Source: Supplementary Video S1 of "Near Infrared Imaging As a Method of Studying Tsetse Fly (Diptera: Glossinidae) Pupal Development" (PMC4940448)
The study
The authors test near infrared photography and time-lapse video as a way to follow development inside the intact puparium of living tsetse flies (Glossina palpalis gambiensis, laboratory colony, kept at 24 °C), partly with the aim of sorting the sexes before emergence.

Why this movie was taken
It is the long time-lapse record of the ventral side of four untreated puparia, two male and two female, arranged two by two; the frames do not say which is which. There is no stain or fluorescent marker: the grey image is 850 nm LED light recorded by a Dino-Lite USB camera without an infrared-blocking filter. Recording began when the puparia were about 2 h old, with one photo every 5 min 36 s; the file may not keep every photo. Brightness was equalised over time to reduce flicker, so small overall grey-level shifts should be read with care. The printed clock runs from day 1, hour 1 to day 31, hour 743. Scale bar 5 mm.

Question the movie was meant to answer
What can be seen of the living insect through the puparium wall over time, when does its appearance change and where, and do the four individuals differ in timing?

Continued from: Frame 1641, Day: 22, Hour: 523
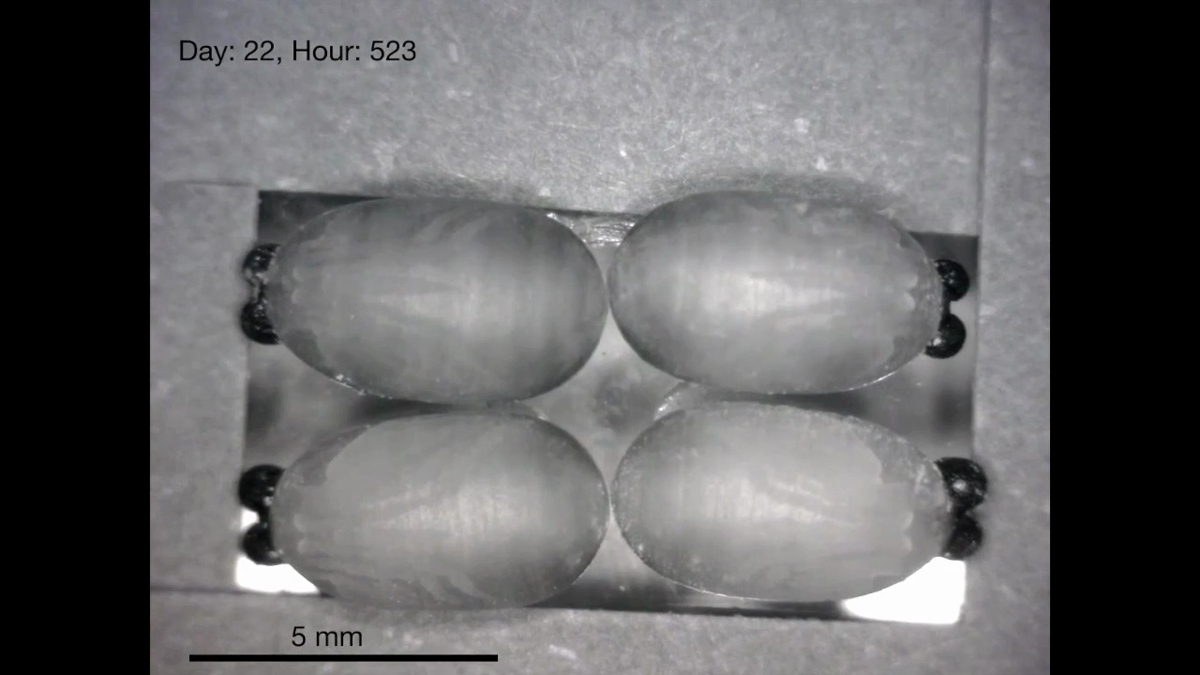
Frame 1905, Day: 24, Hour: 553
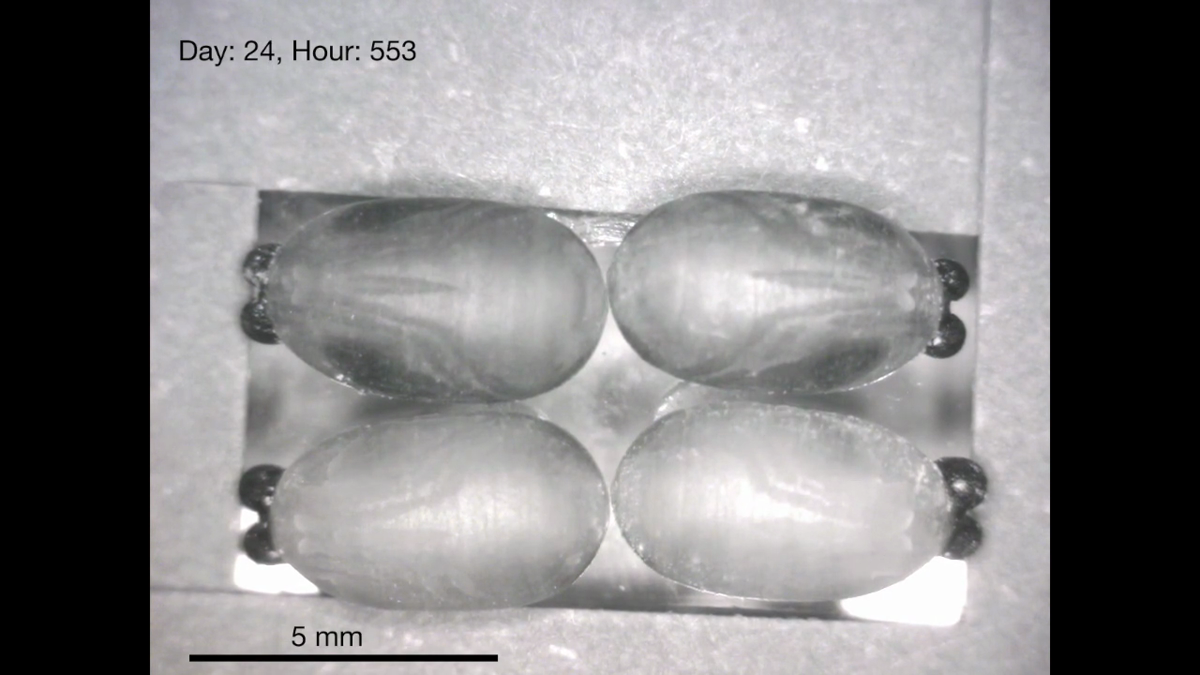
The two females, which lie head to head, pigment their adult wings, and the two males only begin to follow at the end of this interval. This is the first visible sex difference, with sex assigned by the authors' label. In both females, one rear flank patch is visible by hours 524 to 526, both are by hour 533, and they deepen through about hour 540, then change little. The change is local and paired even as the card brightens, so it is pigment, probably melanin in wing bristles and membrane. A slender dark midline streak, probably the proboscis, and oblique leg outlines also sharpen. A narrow dark arc crosses one female's head end from about hour 537; it may be an edge of the head or a fluid boundary.

The sharp scalloped rear edge fades in the females as darkening spreads, and in the males only between hours 549 and 553. It was therefore not just pupal cuticle, as I suggested, but probably a fluid–gas boundary, perhaps lost as moulting fluid is resorbed.

The males' inner flanks stay level until about hour 545, then turn faintly grey by 549 to 552. They thus lag by about a day, consistent with other work in which pharate tsetse females melanise one to two days before males (PMC10191111). Detachment on day 5 alternated between sexes, so the divergence came later.

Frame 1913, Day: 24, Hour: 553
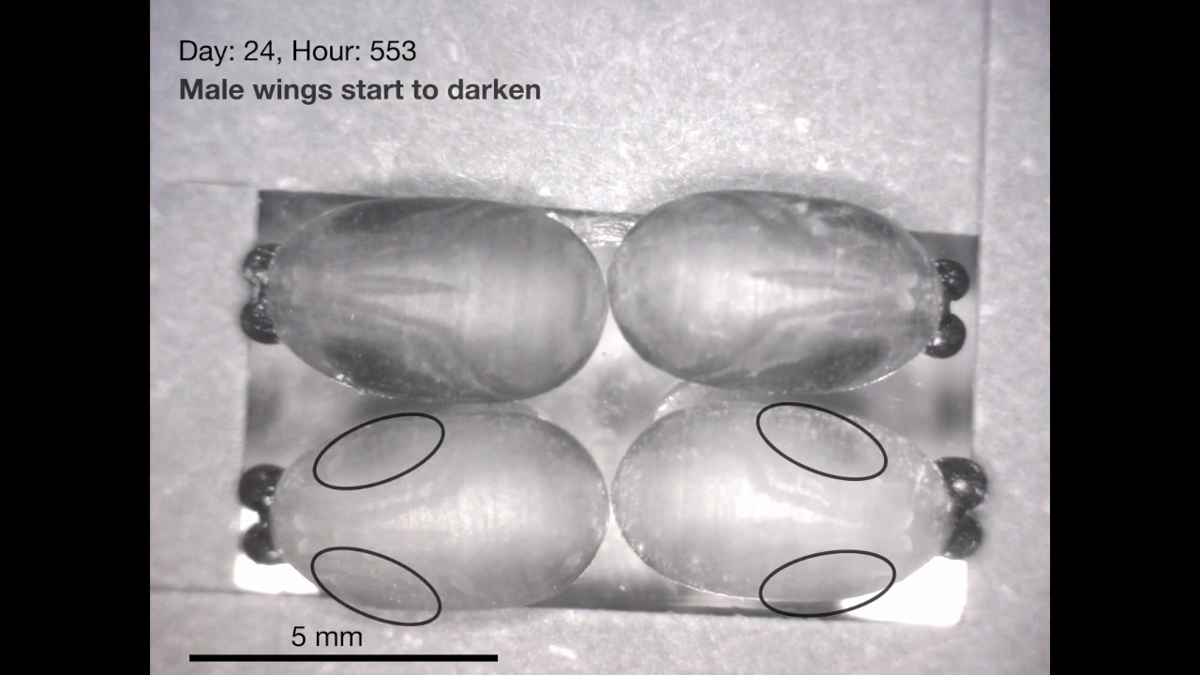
The two males are in the early part of the step the females took about a day ago: the authors place the start of male wing darkening here, at the rear flanks, where the females' wings are already dark. The insects do not visibly change within this moment, because the clock stays at hour 553. The marked regions are faintly but genuinely grey, continuing a slow darkening that began about hour 548, so the label agrees with what the insects show. Against the females' first visible patches at hours 524 to 526, the lag is about 25 hours, and possibly a little more, since the females were already starting when the record resumed.

The males' scalloped rear edge fades as this begins, much as the females' did around their own darkening. That repeated sequence suggests one late programme running later in males. In other insects, falling ecdysteroid permits both moulting-fluid resorption and cuticle pigmentation, so a later hormone decline in males is a plausible cause, but it cannot be tested here.

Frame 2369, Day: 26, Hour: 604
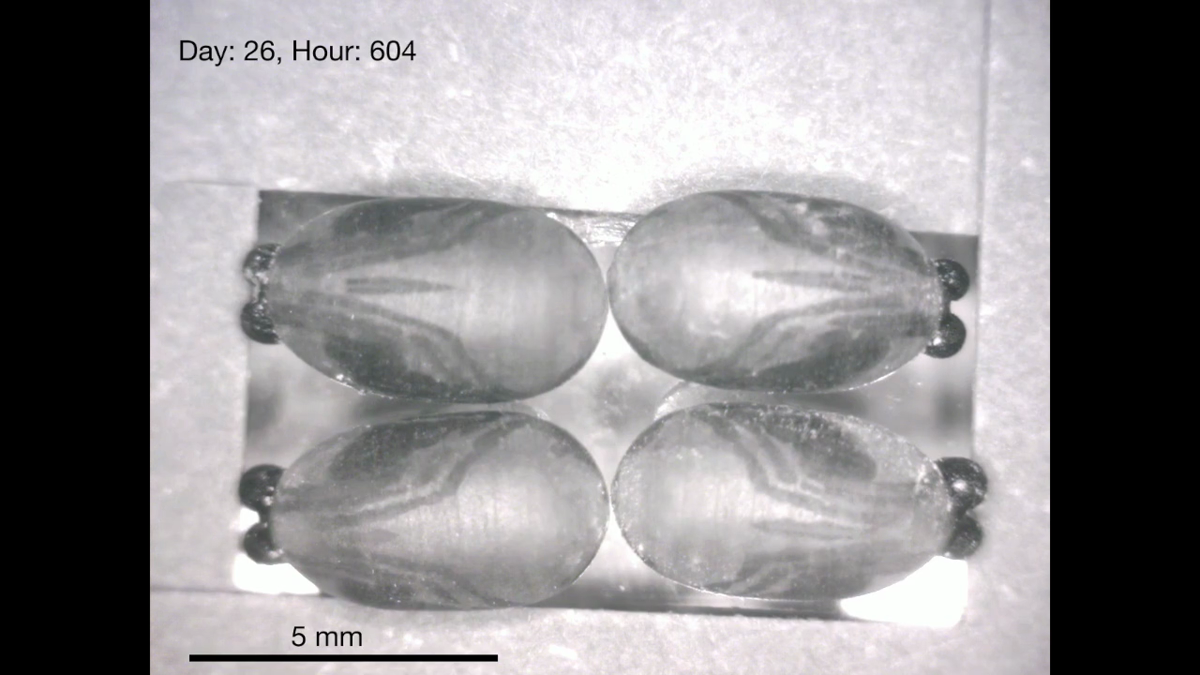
The two males now pigment their adult wings unmistakably, following the females' course. Their inner rear flank patches are half-developed by about hours 554 to 556, plain by 566 and deep by 579, then change little; the outer wings lag by several hours. The females passed the same half-way point at about hours 526 to 530, so the lag is about 25 to 30 hours, in line with the authors' labels. The two males are nearly synchronous, so in these four animals timing splits by sex.

Pigmentation then becomes evident beyond the wings: dark oblique leg bands with pale gaps sharpen from about hour 566, and the slender midline proboscis emerges, still weaker than the females'. The females' legs and proboscis also gain contrast after their wings level off. Wings probably show first because folded, bristle-bearing membrane stacks many absorbing layers, though local melanin synthesis could also start earlier there. The males' outer wings look paler, perhaps because their bodies are rolled slightly. The narrow arc at one female's head end fades by about hour 570, and otherwise the head-end halves stay pale, so pigmentation there remains undetected.

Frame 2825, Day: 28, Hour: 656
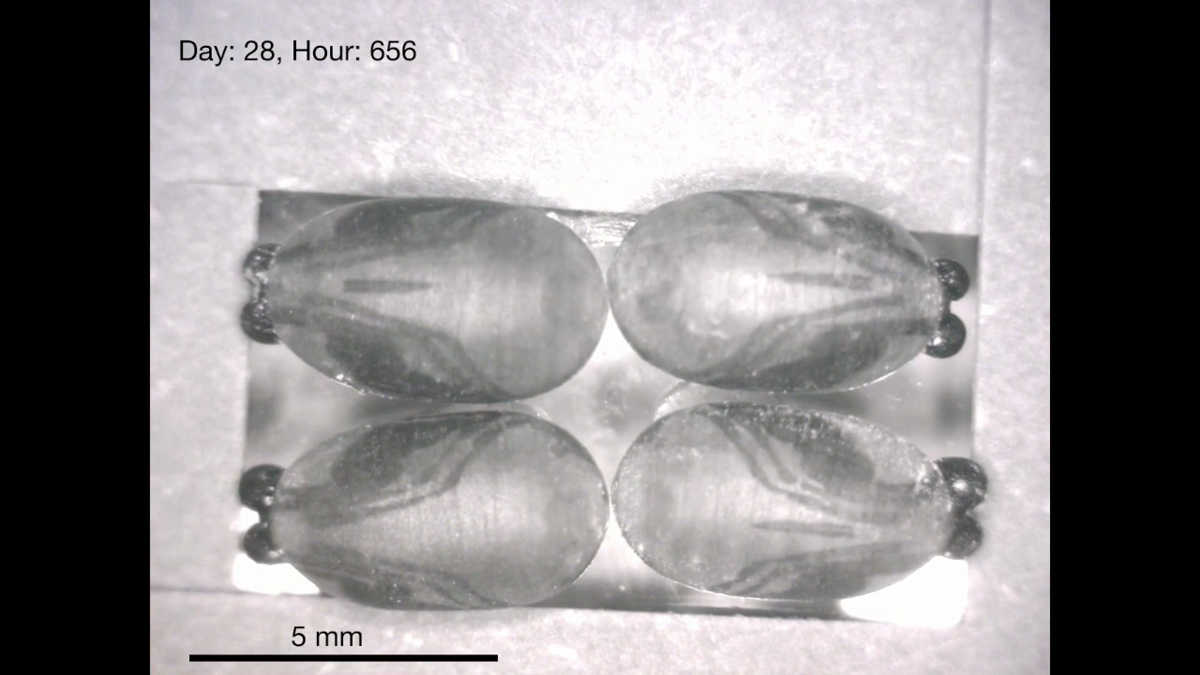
The four insects are finishing adults rather than redrawing their body plan: wing pigment is already near its plateau, and none has emerged by hour 656. The latest differences lie along the midline and at the head end.

In both females the proboscis streak darkens into a more solid bar and shortens from its head-facing end, mostly between hours 613 and 630. A diffuse grey patch also becomes visible near the head by about hour 630 and persists, so the head ends are no longer uniformly pale. The head capsule or front of the thorax may be tanning. The proboscis is unlikely to have shrunk: its base is more probably hidden as the head shifts, or as moulting fluid is resorbed and optical contact changes.

One male's proboscis grows clearer and darker, as the females' did earlier. The other's stays indistinct, perhaps because of its roll, although its leg outlines become cleaner. Both males show the first faint head-end greying only by about hour 656. The females therefore still appear ahead, but these subtler marks time the sexes less reliably than wings.

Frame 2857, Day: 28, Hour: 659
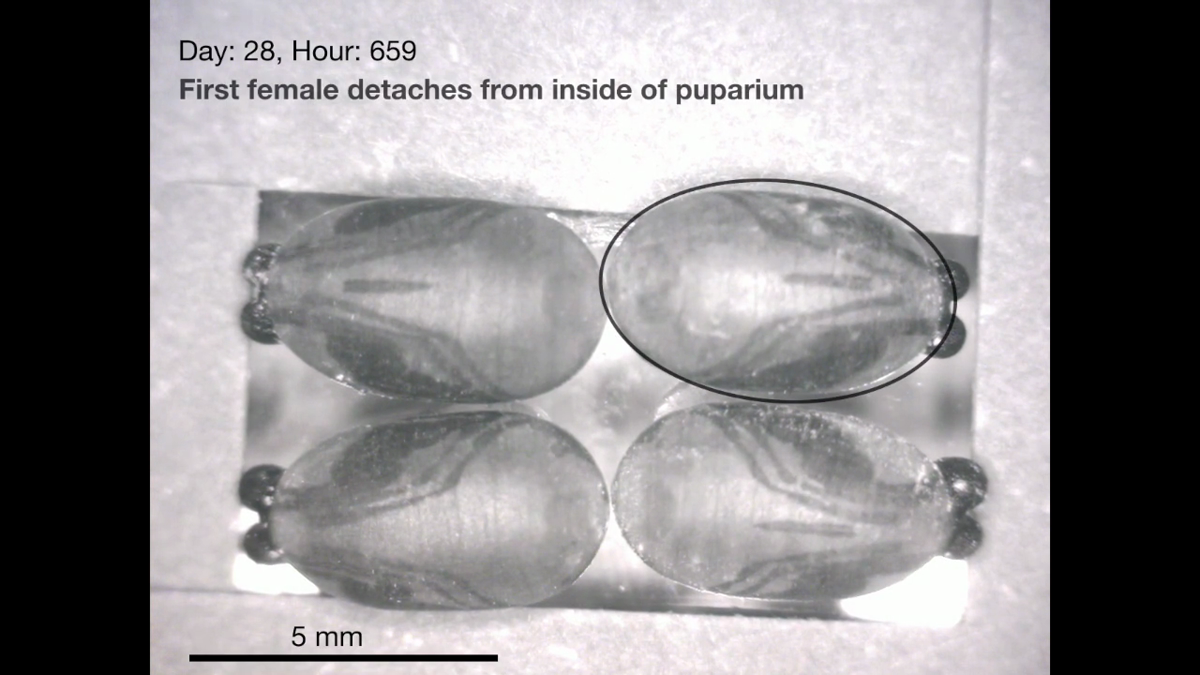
The authors mark this as the start of one female's detachment from her puparium, and in the frames the loosening is small and local. At her head end, the grey patch becomes more mottled between hours 656 and 659, with small pale spots along its outer edge, and the head-facing tip of her proboscis softens and appears shorter. Her wings and legs stay in place, so she has not visibly turned or advanced, and the case is closed.

Air replacing a thin fluid layer under the wall would probably scatter more light and break up the view in this patchy way. In other higher flies, the pharate adult resorbs moulting fluid before emergence and is left in a dry, loose wrapping of pupal cuticle. This would free her to push later, unlike the day 5 separation, which produced the pupa. It also favours lost optical contact over shrinkage for the shortening proboscis. The other female and both males show no comparable change.

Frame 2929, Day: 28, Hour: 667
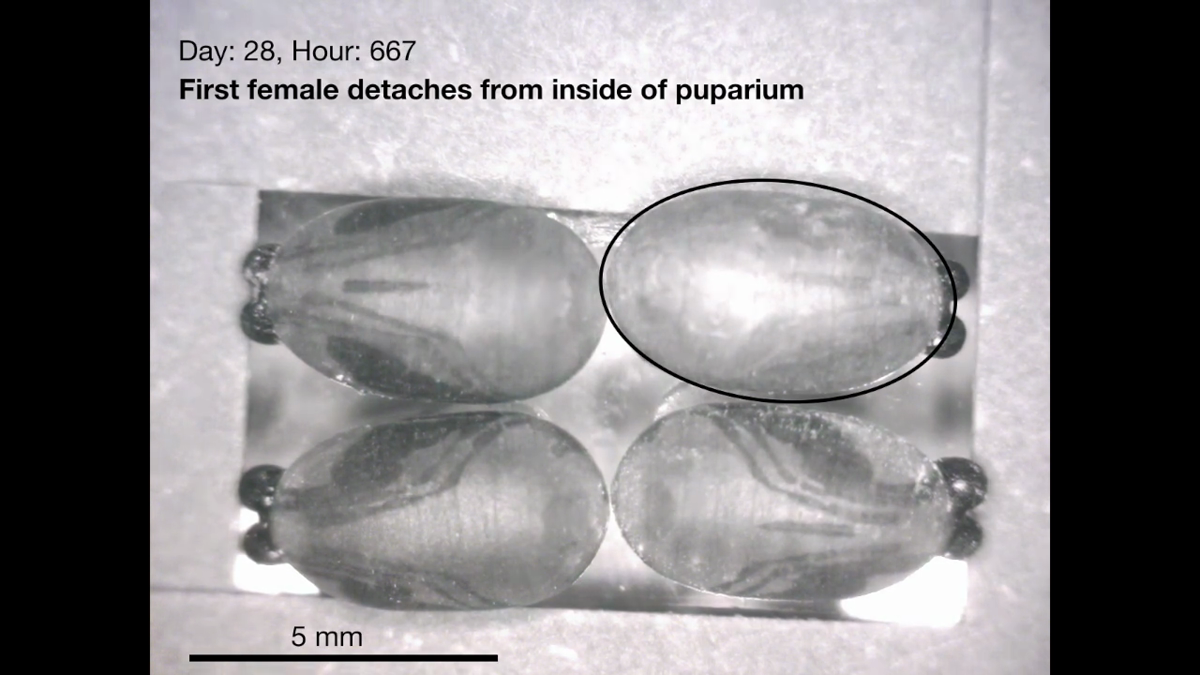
The marked female loosens from most of the ventral wall of her puparium within about eight hours, the wave spreading from her head end over the flanks and last to her proboscis. Her wings and legs are still dark near hour 661, fade by 662 and are largely veiled by 663. Her proboscis stays sharp through 665, then nearly vanishes by 667, while the body between brightens.

Melanised cuticle would not lose its pigment this fast, so she has lost optical contact: probably, air has replaced the last moulting fluid, and the scattering wall now blurs whatever no longer touches it. This supports my fluid-loss reading at hour 659. The stepwise order suggests that fluid clings longest beside the proboscis, though small movements of her body could also help break contact.

The other female's wings and legs may be softening toward her head by hour 667, possibly her own onset. Both males stay unchanged, and no case has opened.

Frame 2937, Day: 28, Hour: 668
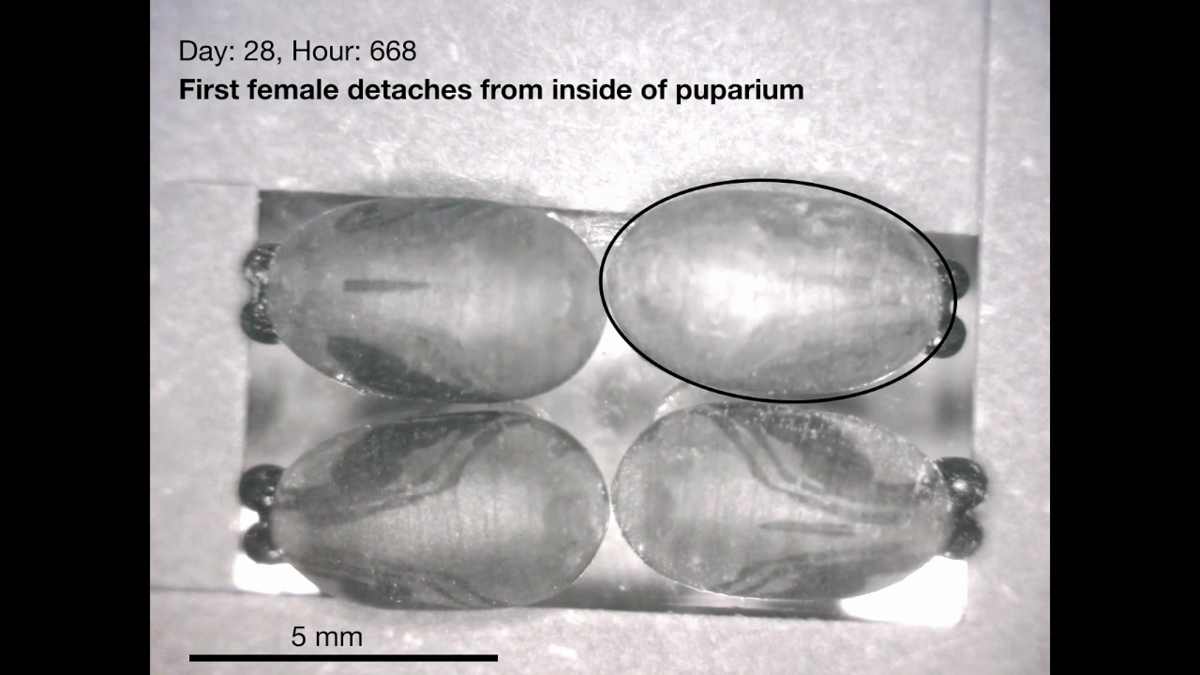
The second female is now detaching too, which confirms the possible onset I noted at hour 667. Within about an hour her leg bands almost vanish on both sides. The wing on the flank away from the neighbouring male breaks into pale and dark streaks, while her other wing and proboscis stay sharp.

Pigment could not disappear from one wing and not its partner this fast, so air is probably replacing the last moulting fluid along her legs and beneath that wing. The streaks would then be remnants of fluid still held in narrow gaps, perhaps along wing folds. A slight roll of her body could explain the one-sided start, but her proboscis has not shifted.

As in the first female, the proboscis keeps contact longer than the legs. Her wings begin to fade about six hours after the first female's, so the two are close in timing. Both males still show clear legs and wings, and no case has opened.

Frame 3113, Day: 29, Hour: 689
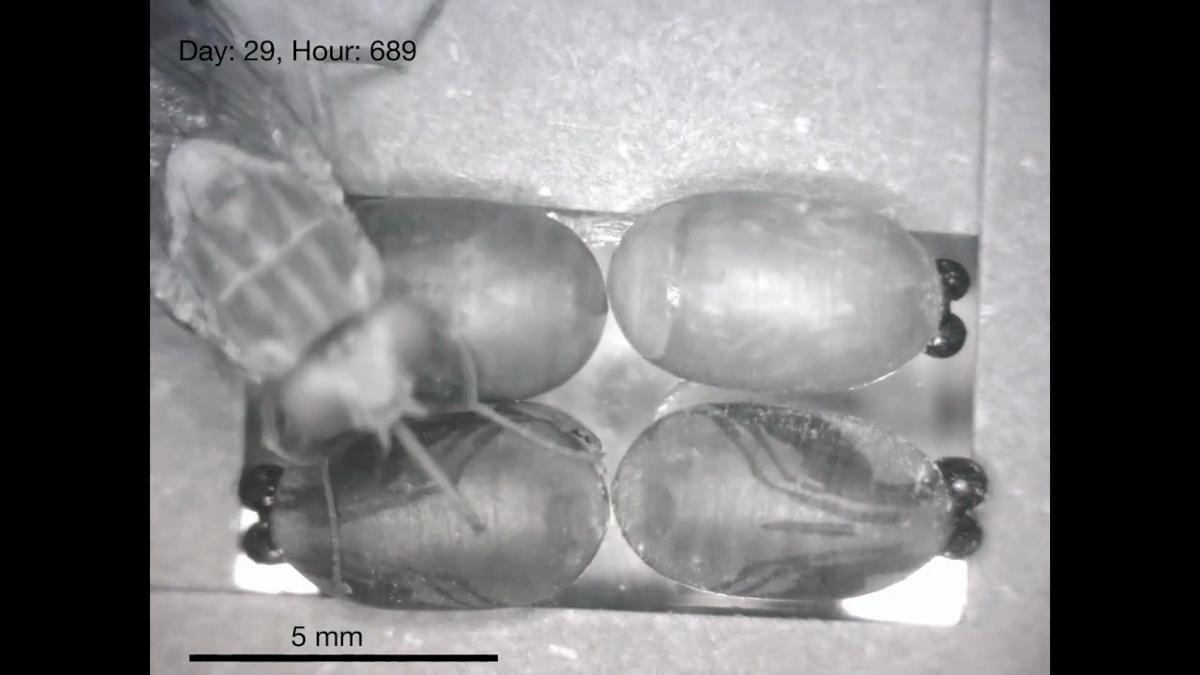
The first female leaves her puparium, the first emergence among the four, and the record catches her partway out. Her case is closed and full at hour 679. At hour 680 her head, thorax and folded legs lie outside, bent across the card, while her rear is still inside. By hour 681 the case is evenly pale and empty, with a curved edge across its head end that probably marks where the cap split away. Escape thus takes less than two hours. In other higher flies, an inflatable head sac, the ptilinum, breaks the cap open; none can be made out at this moment. She emerged roughly 21 hours after detachment began, so loosening appears to be a separate, much earlier step.

From hour 688 a walking adult, presumably this female, moves over her neighbours: her thorax shows longitudinal stripes crossed by its transverse suture, and her head and jointed legs extend forward.

The second female's wings fade by hour 672, while her proboscis grows faint but persists through 687, confirming later loss along the midline. The visible part of her case remains closed at 689. Both males keep sharp wings and legs, so they have not detached. Their head ends are distinctly grey by about hour 671, a step the females took around 40 hours earlier.

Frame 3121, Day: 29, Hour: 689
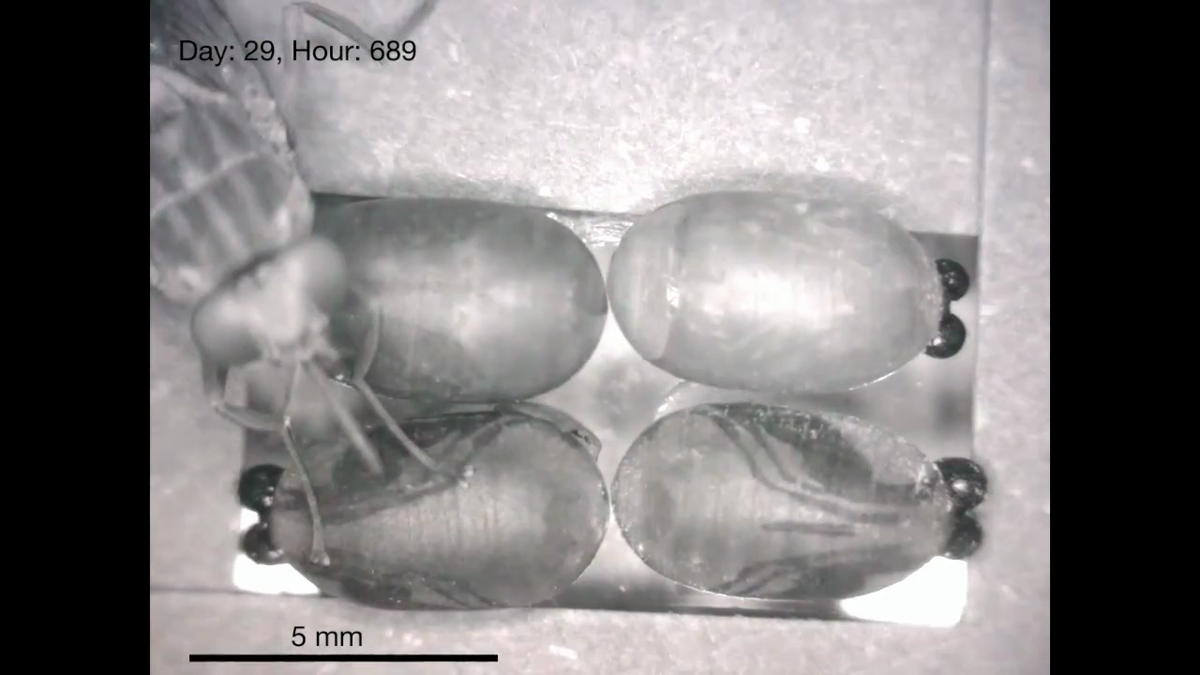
The newly emerged female, presumably from the open case, stays active as a walking adult: within hour 689 she backs off or is displaced by roughly a millimetre, and her feet take new positions on her neighbours. Her face now comes into view between two large compound eyes, with no inflated ptilinum evident. In other higher flies, that sac is withdrawn after emergence.

Her eyes are mid-grey at 850 nm, darker than her face but paler than her dark thoracic stripes, so eye pigment absorbs moderately here. Another near-infrared study of this tsetse does report dark eyes in otherwise unpigmented males inside the case (PMC10191111). Their absence from this record therefore probably owes much to the ventral view, with the eyes at the sides of the head. A straight, unjointed rod about 2 mm long moves with her head while her jointed legs shift separately. It is probably the proboscis with its sheathing palps, now projecting forward rather than lying back along the belly as in the pupa.

The second female's visible case remains closed, and both males keep sharp wings and legs, so neither shows detachment yet.

